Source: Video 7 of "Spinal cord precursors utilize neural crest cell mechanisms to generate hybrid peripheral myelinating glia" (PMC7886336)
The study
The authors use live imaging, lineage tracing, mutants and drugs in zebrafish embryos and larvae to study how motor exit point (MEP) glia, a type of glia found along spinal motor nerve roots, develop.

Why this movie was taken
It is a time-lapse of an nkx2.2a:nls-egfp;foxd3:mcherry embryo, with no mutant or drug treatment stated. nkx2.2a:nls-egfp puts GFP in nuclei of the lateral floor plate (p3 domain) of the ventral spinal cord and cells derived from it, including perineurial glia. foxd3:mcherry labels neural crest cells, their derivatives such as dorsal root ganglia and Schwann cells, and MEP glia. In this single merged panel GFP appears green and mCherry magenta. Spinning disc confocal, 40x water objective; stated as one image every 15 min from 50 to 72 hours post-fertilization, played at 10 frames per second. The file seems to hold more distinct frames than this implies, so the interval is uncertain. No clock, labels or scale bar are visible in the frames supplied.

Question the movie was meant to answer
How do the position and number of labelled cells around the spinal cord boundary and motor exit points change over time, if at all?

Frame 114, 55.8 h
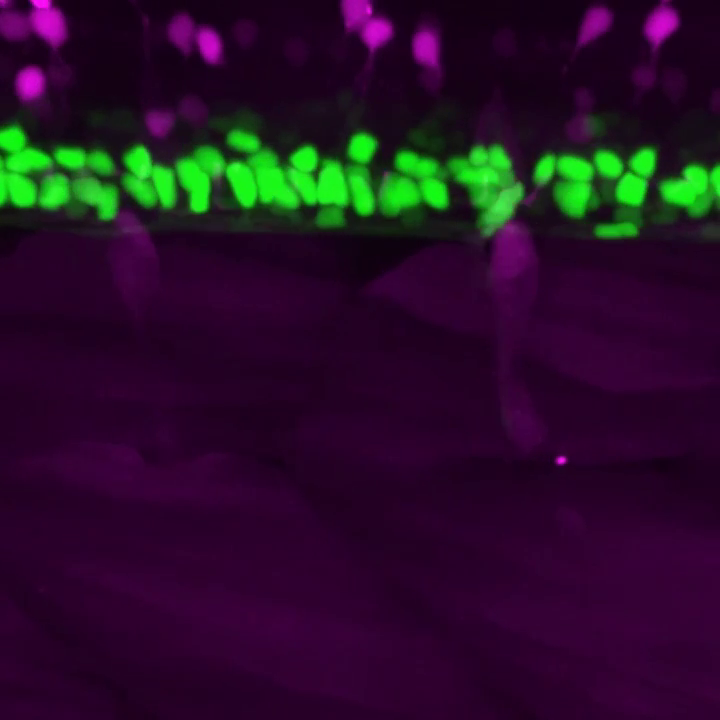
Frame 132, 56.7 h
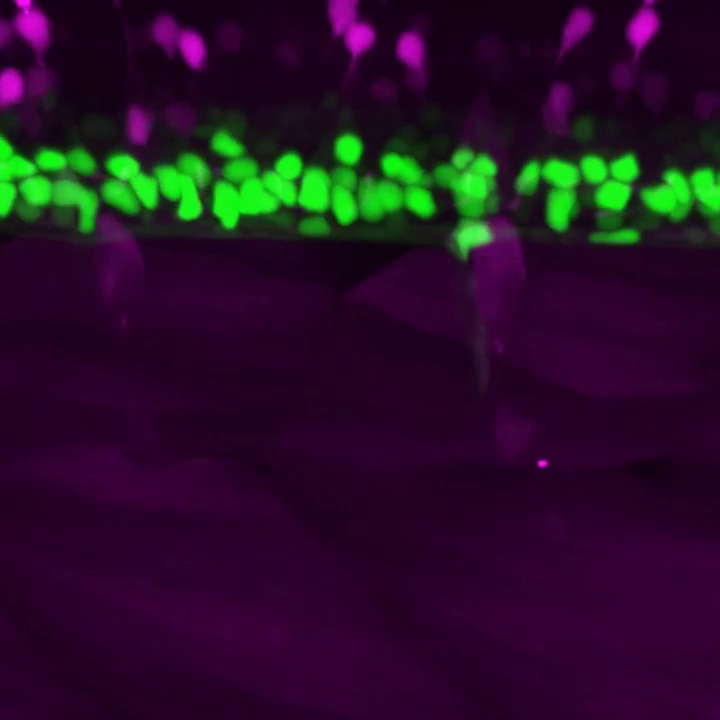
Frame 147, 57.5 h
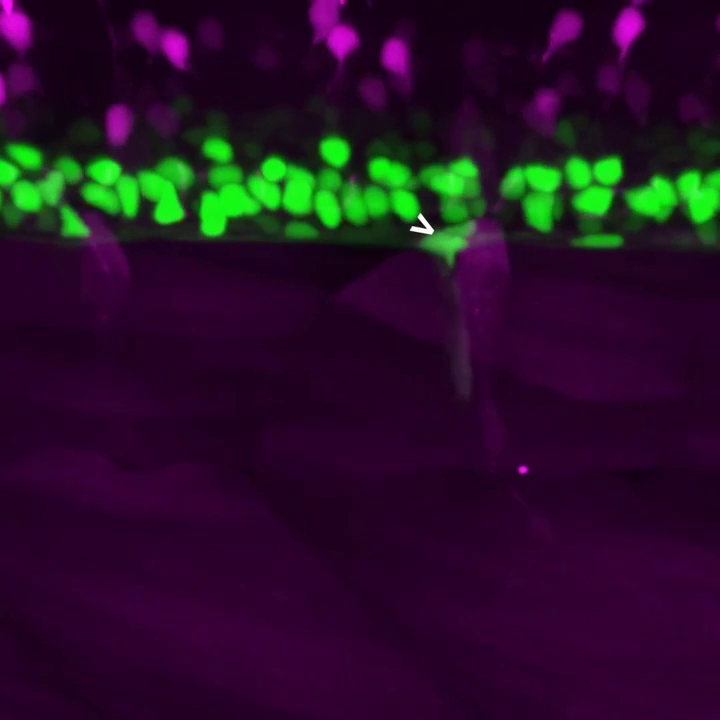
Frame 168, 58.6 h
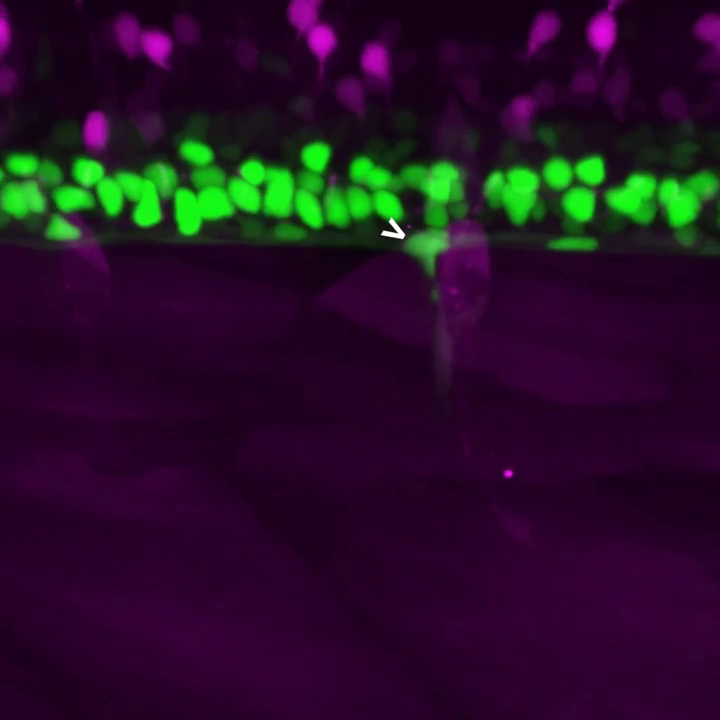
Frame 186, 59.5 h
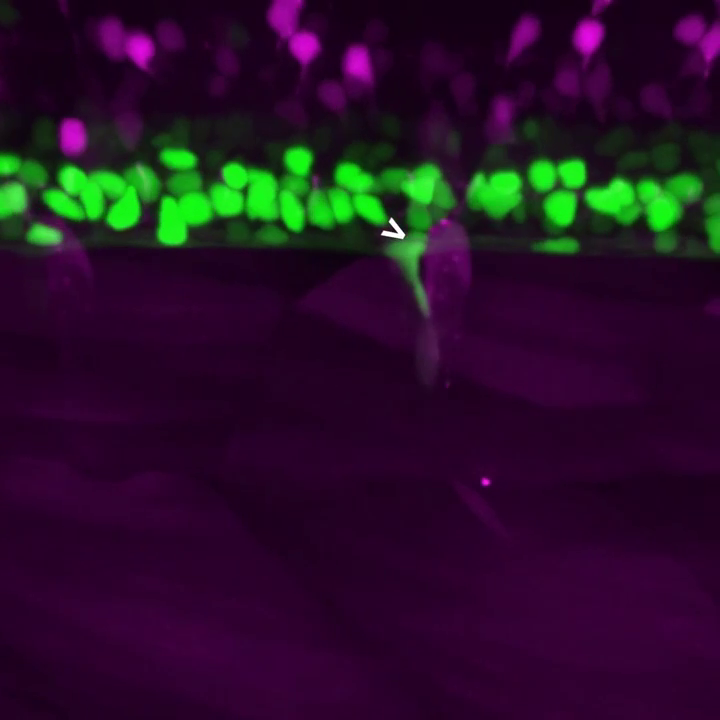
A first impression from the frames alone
GFP appears in the leading process as the nucleus lodges: possible nuclear-envelope rupture and repair. Seen: no GFP process is visible on the root at frame 114, but by about frame 124 a faint GFP process reaches far down it. The body then dims and spreads (to frame 147), and the GFP is compact again by frame 207, before any mitosis. Established: escape of an NLS-tagged fluorescent protein into the cytoplasm is a standard sign of envelope rupture during confined migration. Inference: squeezing may rupture and reseal the envelope in this glial precursor in vivo. The simpler alternatives are a normal cytoplasmic pool of nls-EGFP in a process that moved into focus, or an extremely stretched nucleus.

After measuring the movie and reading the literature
Nuclear GFP fills exiting glial cell's leading process
In one glial precursor seen leaving the spinal cord, a green protein that should stay in the nucleus gradually filled the thin process ahead of it; ordinary cytoplasm filling a swelling process explains this about as well as leakage from the squeezed nucleus, and nothing shows that the nucleus burst and resealed.

What cannot be answered comes first. Rupture of the nuclear envelope needs an envelope, chromatin or cGAS/BAF label and raw z-stacks; this merged 8-bit movie has none, and only one cell (1 of 1) is seen to pass through an exit point.

What is seen is real. The precursor's nucleus drops to the cord edge between frames 112 and 117. Just then a thin process along the motor root turns green over its whole length. A very faint trace is already there from about frame 103, and the later 'compact' state is largely the nucleus moving into the process.

Does protein leave the nucleus? Some measurements lean that way. Process GFP relative to mCherry climbs from 0.09 to about 1.0. Measured by one method in the same cell, its peak of 1.12 falls within the mitotic range of 0.79-1.16, when the envelope is open, and above the 0.26-0.62 found in interphase after exit. Nuclear p95 drops 10-17% while neighbours hold steady, some of them saturated.

Others lean against. Between frames 133 and 145 GFP and mCherry rise together at constant ratio, so the process is swelling. Summed nuclear GFP returns by frame 151. The cell's mCherry rises later, which would itself lower later ratios. A daughter's process reaches 0.46-0.89. Early ratios are diluted by another mCherry-positive cell on the root. The rise takes about 90 minutes and persists for hours. After mitosis, absolute GFP falls within one picture but the ratio stays noisy, so that clock is imperfect.

Videos 3-5 cannot test repetition because they carry membrane GFP. A second nucleus resting at the edge shows almost nothing below it, a weak negative.

In the source paper, Figure 1B shows another exiting cell with a green stub and faint tail, uncommented; Figure 1 supplement 2 plots a population fall in nuclear GFP of similar size; Figure 3H shows no obvious long green process in cells already out; Figure 5 supplement 1B shows green processes on settled cells after anti-GFP staining. The nearest paper reports slight nls-GFP leakage without rupture in confined zebrafish neural crest.

I commit, narrowly, to an ordinary cytoplasmic pool filling a swelling process (48%). Leakage without rupture is next (29%); rupture and repair is possible (15%) but untested. The claim extends to this one cell only.

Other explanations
1. Leakage without rupture (stretched pores), about 29%. For: onset as the nucleus lodges; peak ratio 1.0-1.1 against 0.26-0.62 afterwards; nuclear p95 dims; precedent in zebrafish trunk neural crest. Against: the cell's mCherry also rises (nuclear red 65 to 88), which alone would lower the later ratio, leaving roughly a onefold to twofold excess (inference); summed nuclear GFP recovers by f151; daughter's process overlaps.
2. Envelope rupture and repair, about 15%. For: as 1, plus the bead ahead of the tip. Against: rise over about 90 min and a plateau of hours, where after mitosis process GFP fell from 37.9 to 12.3 in one picture (the ratio, however, stayed noisy, so this clearance is not clean); nucleus keeps strong contrast; no rupture marker.
3. Very stretched nucleus or chromatin filling the process, about 5%. For: a true nuclear spike forms at f180-200. Against: dim process and bright tip are sharply separate at f115-150; the process is mCherry-rich and grey like mitotic cytoplasm.
4. Focus, bleaching, drift or another cell, about 3%. Against: neighbours stable, drift tracked on a fixed speck, and the nucleus later moves into this process.

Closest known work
Nearest, opened by passages: PMC13661264. Zebrafish trunk neural crest squeezed between tissues; nls-emGFP leaks slightly (about 5% nuclear loss) at maximum deformation; BAF, cGAS and SEM argue against rupture; mitosis and laser ablation used as controls. Same: species, trunk, reporter type, confined migration. Differs: neural crest rather than cord-derived MEP glia, many cells and direct rupture tests there, one cell and none here. What is left as new: only that one MEP glial precursor shows process GFP during exit.
PMC7886336 (source, passages and figures): see above.
PMC10562931 (transition-zone review, opened by keyword): no match for nucleus, squeeze or rupture.
Seen only as search results, not opened: PMC4181976 and PMC6190867 (MEP glia), PMC12904361 (nuclear hernia in migrating mouse neurons), PMC10617605 (C. elegans P-cell nuclei in constrictions).

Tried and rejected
Burst-then-recover kinetics: not found; gradual rise, second step matched by mCherry. Lasting loss of summed nuclear GFP: not found, sum back by f151. Clean post-mitotic clearance as a clock: absolute GFP drops, but the ratio is 0.81-0.98 at f265-268 and 0.37-0.92 later. A first comparison with only the lowest interphase values (0.26-0.27) overstated the contrast; the full range is 0.26-0.62. Nuclear segmentation before f115 picked a neighbour, so there is no pre-lodging nuclear baseline. Mass balance: dropped, because of scatter and saturation. Videos 3-5: confounded by membrane GFP.

